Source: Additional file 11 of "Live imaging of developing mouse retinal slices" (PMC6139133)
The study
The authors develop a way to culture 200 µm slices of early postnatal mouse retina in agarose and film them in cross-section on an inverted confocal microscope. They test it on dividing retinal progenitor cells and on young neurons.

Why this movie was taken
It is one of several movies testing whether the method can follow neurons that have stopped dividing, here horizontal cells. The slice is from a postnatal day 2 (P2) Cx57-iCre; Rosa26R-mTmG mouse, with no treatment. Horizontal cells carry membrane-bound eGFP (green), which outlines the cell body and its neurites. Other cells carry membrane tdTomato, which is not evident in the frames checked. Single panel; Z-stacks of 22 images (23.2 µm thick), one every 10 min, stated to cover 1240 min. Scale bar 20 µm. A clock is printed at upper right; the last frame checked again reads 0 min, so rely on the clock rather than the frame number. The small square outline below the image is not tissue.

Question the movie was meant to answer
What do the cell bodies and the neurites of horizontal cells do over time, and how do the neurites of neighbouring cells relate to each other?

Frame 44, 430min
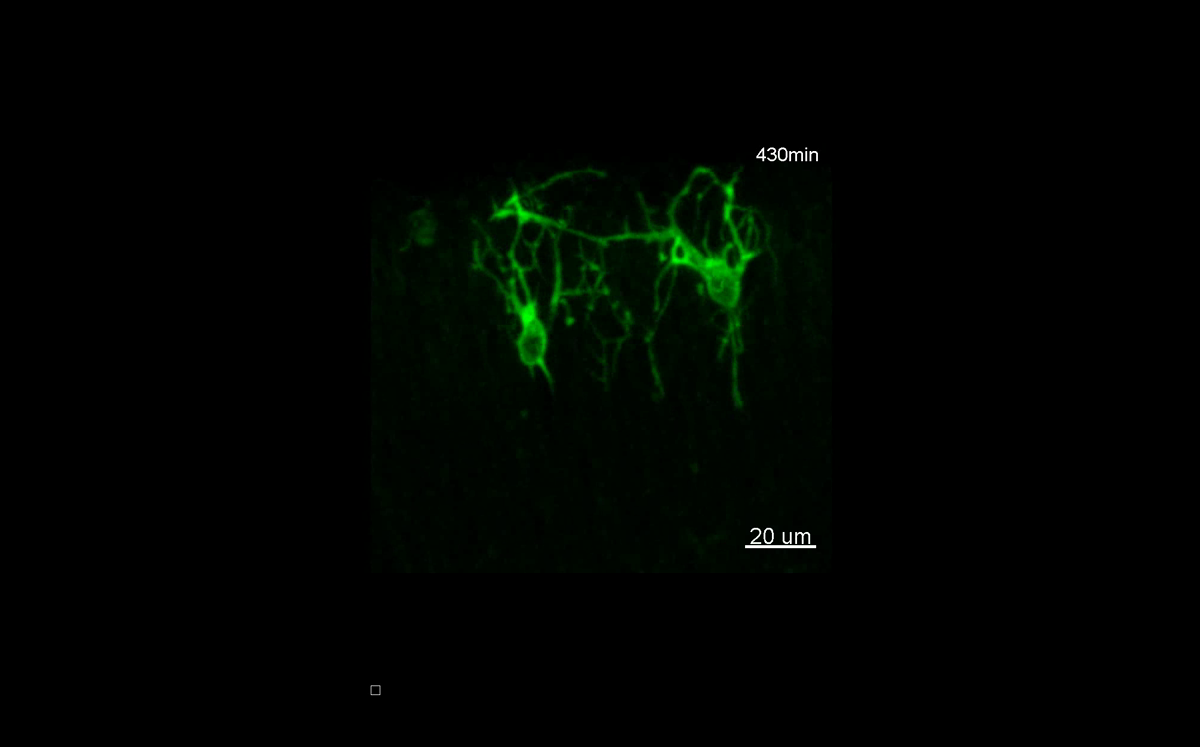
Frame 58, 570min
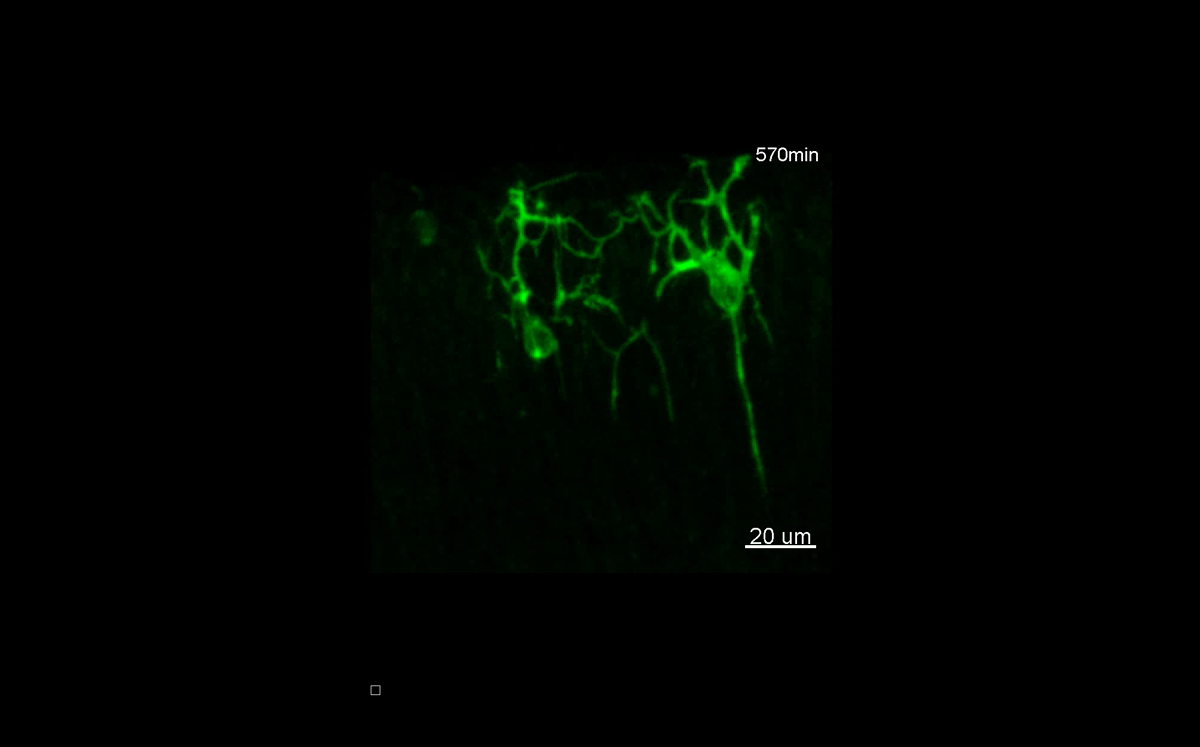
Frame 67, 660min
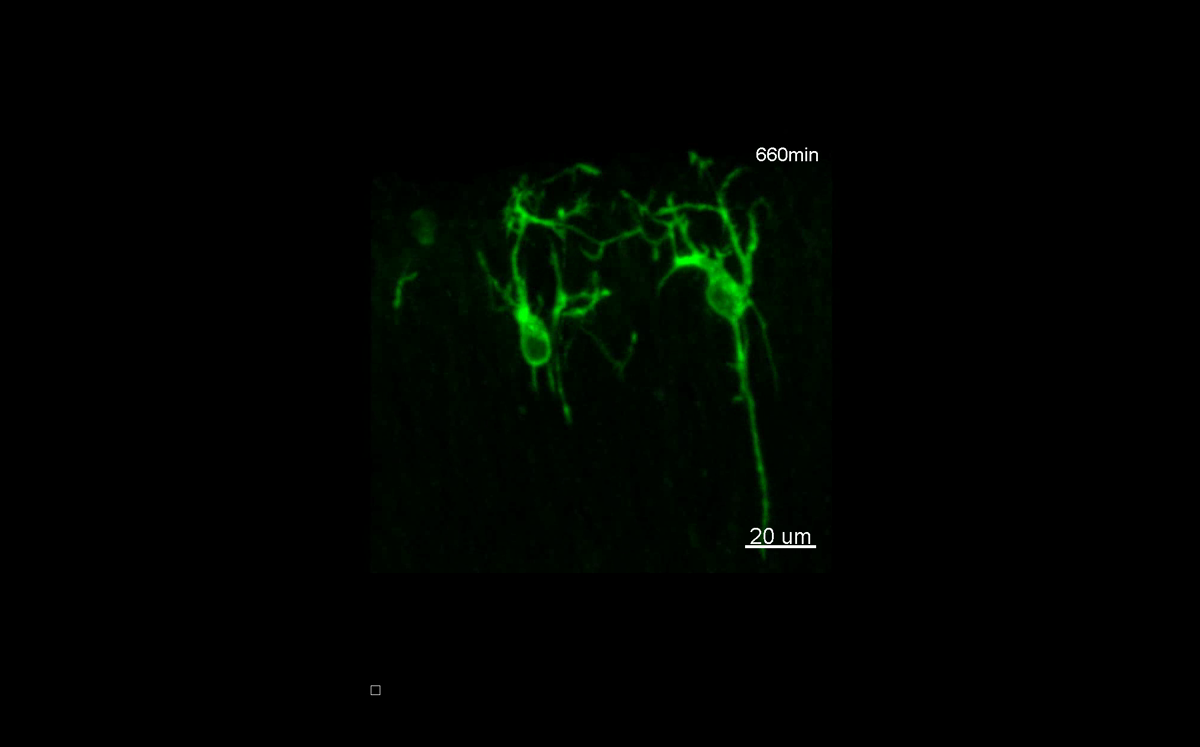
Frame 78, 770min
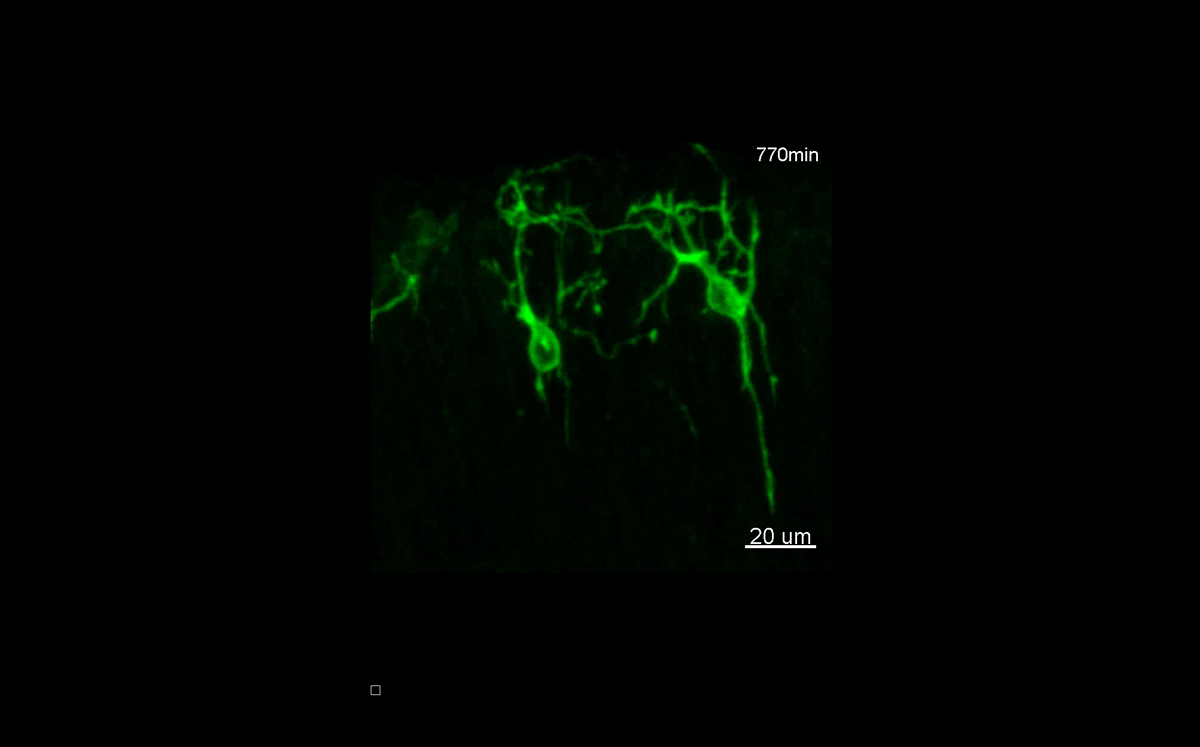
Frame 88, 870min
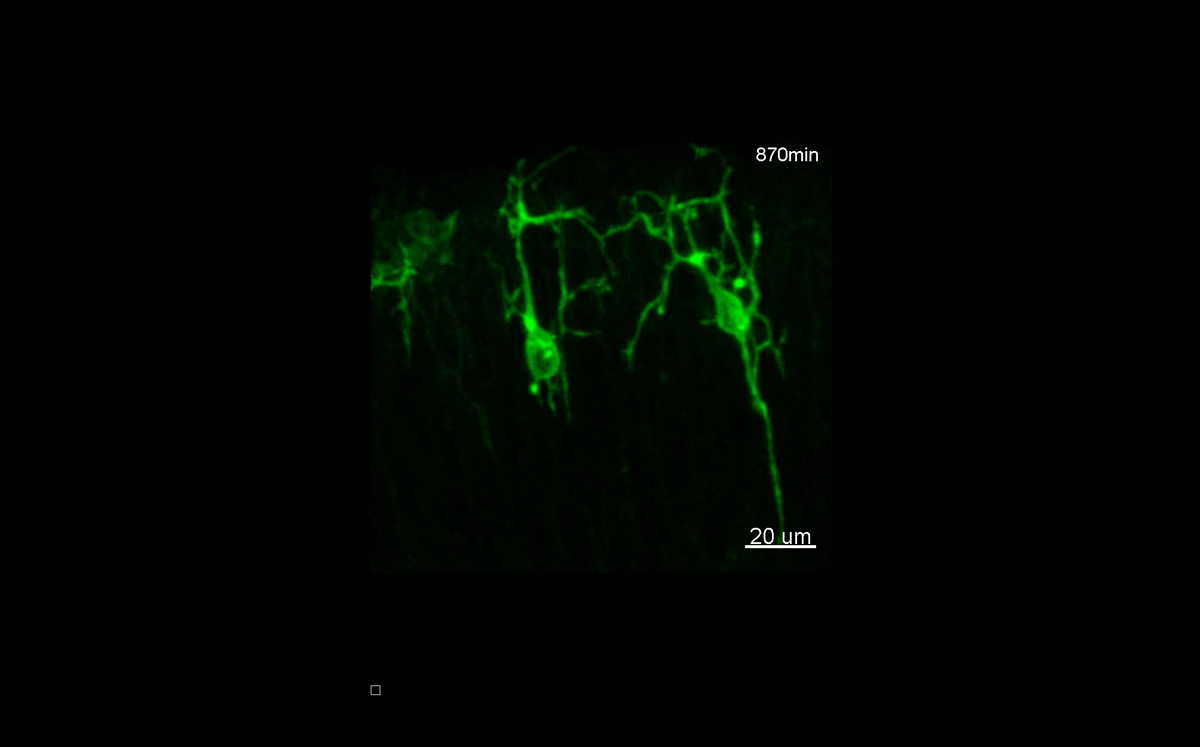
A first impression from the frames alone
A thick lateral branch advances along the path laid down by a thin bridge, up to the node. Seen: at 430 min the first cell's end of the bridge is a short bright foot. The thick segment then lengthens along the same path, to roughly 12 to 13 µm around 570 to 630 min, and reaches the node at about 25 µm by 970 to 1160 min. Beyond the node the strand stays thin at 1160 min. Inference: the early thin contact may template a lateral dendrite, with one cell growing along its neighbour's neurite until it meets a boundary. That would make the bridge a guide rather than only a contact test. Ownership of the strand is not resolved.

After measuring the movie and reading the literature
Thick branch leaves the thin bridge, then rejoins
In one pair of young horizontal cells, a side branch thickens for about 12 µm roughly where a thin bridge to the neighbour lies, but its growing tip then runs several micrometres away from that bridge for over an hour before the two line up again, so the bridge was not a fixed track for the whole branch.

What cannot be tested comes first. Both cells are green, the images are projections, and nothing was ablated, so ownership, contact and guidance are all untested. The tissue edge also drifts apically by about 5 µm on the left between mid-movie and the end, so apparent movement of the bridge has no settled cause. This is one branch in one cell pair.

Two horizontal cells in a P2 mouse retinal slice are joined by a thin apical bridge. Early on, a neurite from the right-hand cell reaches across to the left-hand one (frames 5-12). The first reader proposed that a thick branch of the left cell then advances along this bridge to a node.

The beginning is there. From about 350 to 600 min, brightness of the strand near the left cell roughly doubles (157 to 334) while that cell's shaft is stable, and the bright tip reaches 12-15 µm. The new segment lies within 1-3 µm of the earlier strand at x=548; at x=555, 2 of 6 sampled frames show a second ridge about 4 µm away.

The continuation is not. At 620-710 min the advancing tip and the thin bridge are separate ridges at least 4 µm apart in 9 of 9 distinct frames at x=582 and 7 of 9 at x=588. The same count in earlier frames gives 4 of 24 and 2 of 24, although a third column, x=575, is less clean. The tip is splayed and points apically. Separation then shrinks, and by 900-960 min the two are mostly aligned. The bridge goes from about 6 µm basal of the branch to level with it. The half of the strand beyond the node thinned from 195 to 80, with a partial recovery between.

I think the left cell consolidates its own branch with an exploratory tip (0.5). Guidance of only the first 12 µm, or later capture by adhesion (0.22), and overlap without contact (0.17) remain open. A bridge guiding the whole branch is unlikely (0.08).

The sequence was seen in none of the three other horizontal-cell movies, which appear to be one slice; there a thick branch meets the neighbour and is then lost. The source paper reports dynamic, overlapping lateral neurites and plots overlap in that slice, but not this sequence. Related contact, scaffold and zippering behaviour is described in other systems. The key horizontal-cell papers were not open. Two-colour labelling with full Z-stacks would settle ownership and contact.

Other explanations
1. Bridge guides the whole branch (first reader), 0.08. For: start and end states lie along the strand. Against: tip separate in 9 of 9 distinct frames at x=582, 7 of 9 at x=588.
2. Bridge influences only the first 12 µm, or recaptures the tip later by adhesion, 0.22. For: thickening within 1-3 µm of the earlier strand; convergence at frames 72-98. Against: single event, tissue edge moves as well, depth unknown. Not excluded.
3. Overlap in projection without any contact, 0.17. For: 23 µm of depth collapsed, tissue shift. Against: Y-shaped junctions persist while the strand moves, suggestive only.
4. Display gain, bleaching or held frames, under 0.03. Against: stable shaft during thickening, held frames removed from counts; gain cannot make a second ridge.

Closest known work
Nearest opened: PMC6139133 (source). Same cells, same movie: lateral neurites of neighbours are dynamic and overlap. Left as new: only the sequence of one branch (thickening, tip departure, realignment), n = 1.
PMC13079198 (opened at passages): cultured mouse horizontal cells contact one another in time-lapse; dissociated cells, no branch-following in the passages read.
PMC5931800 (opened at passages): starburst homotypic contact, then a dendritic scaffold guiding partners; similar idea, different cell and layer.
PMC5478281 (opened at passages): axon shaft zippering by adhesion and tension; similar to rival 2, but olfactory axons in culture.
PMC3788765 (opened at passages): transient dendritic filopodia contacts affect dendrite shape in hippocampal culture.
PMC2959082 (opened): only cites Huckfeldt.
Not available: PMC2743396 (Huckfeldt 2009) and PMC6726090 (Reese 2005), the most relevant horizontal-cell papers, so novelty is uncertain. PMC11440617: abstract only.

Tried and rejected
Threshold length along the traced path jumped between 2 and 14 µm and was dropped. The path tracer took the lower arm of a loop near frame 54. Soma brightness peaks failed as a drift reference. Tissue edge between the cells and on the right ran out of the window. The ridge count is not usable after frame 98 because another neurite enters the window. My first reading that the bridge was moved to the branch is withdrawn as a cause: only relative approach is shown. My first description of file 10 (no thick branch) was also wrong: a thick branch meets the neighbour, then is lost.

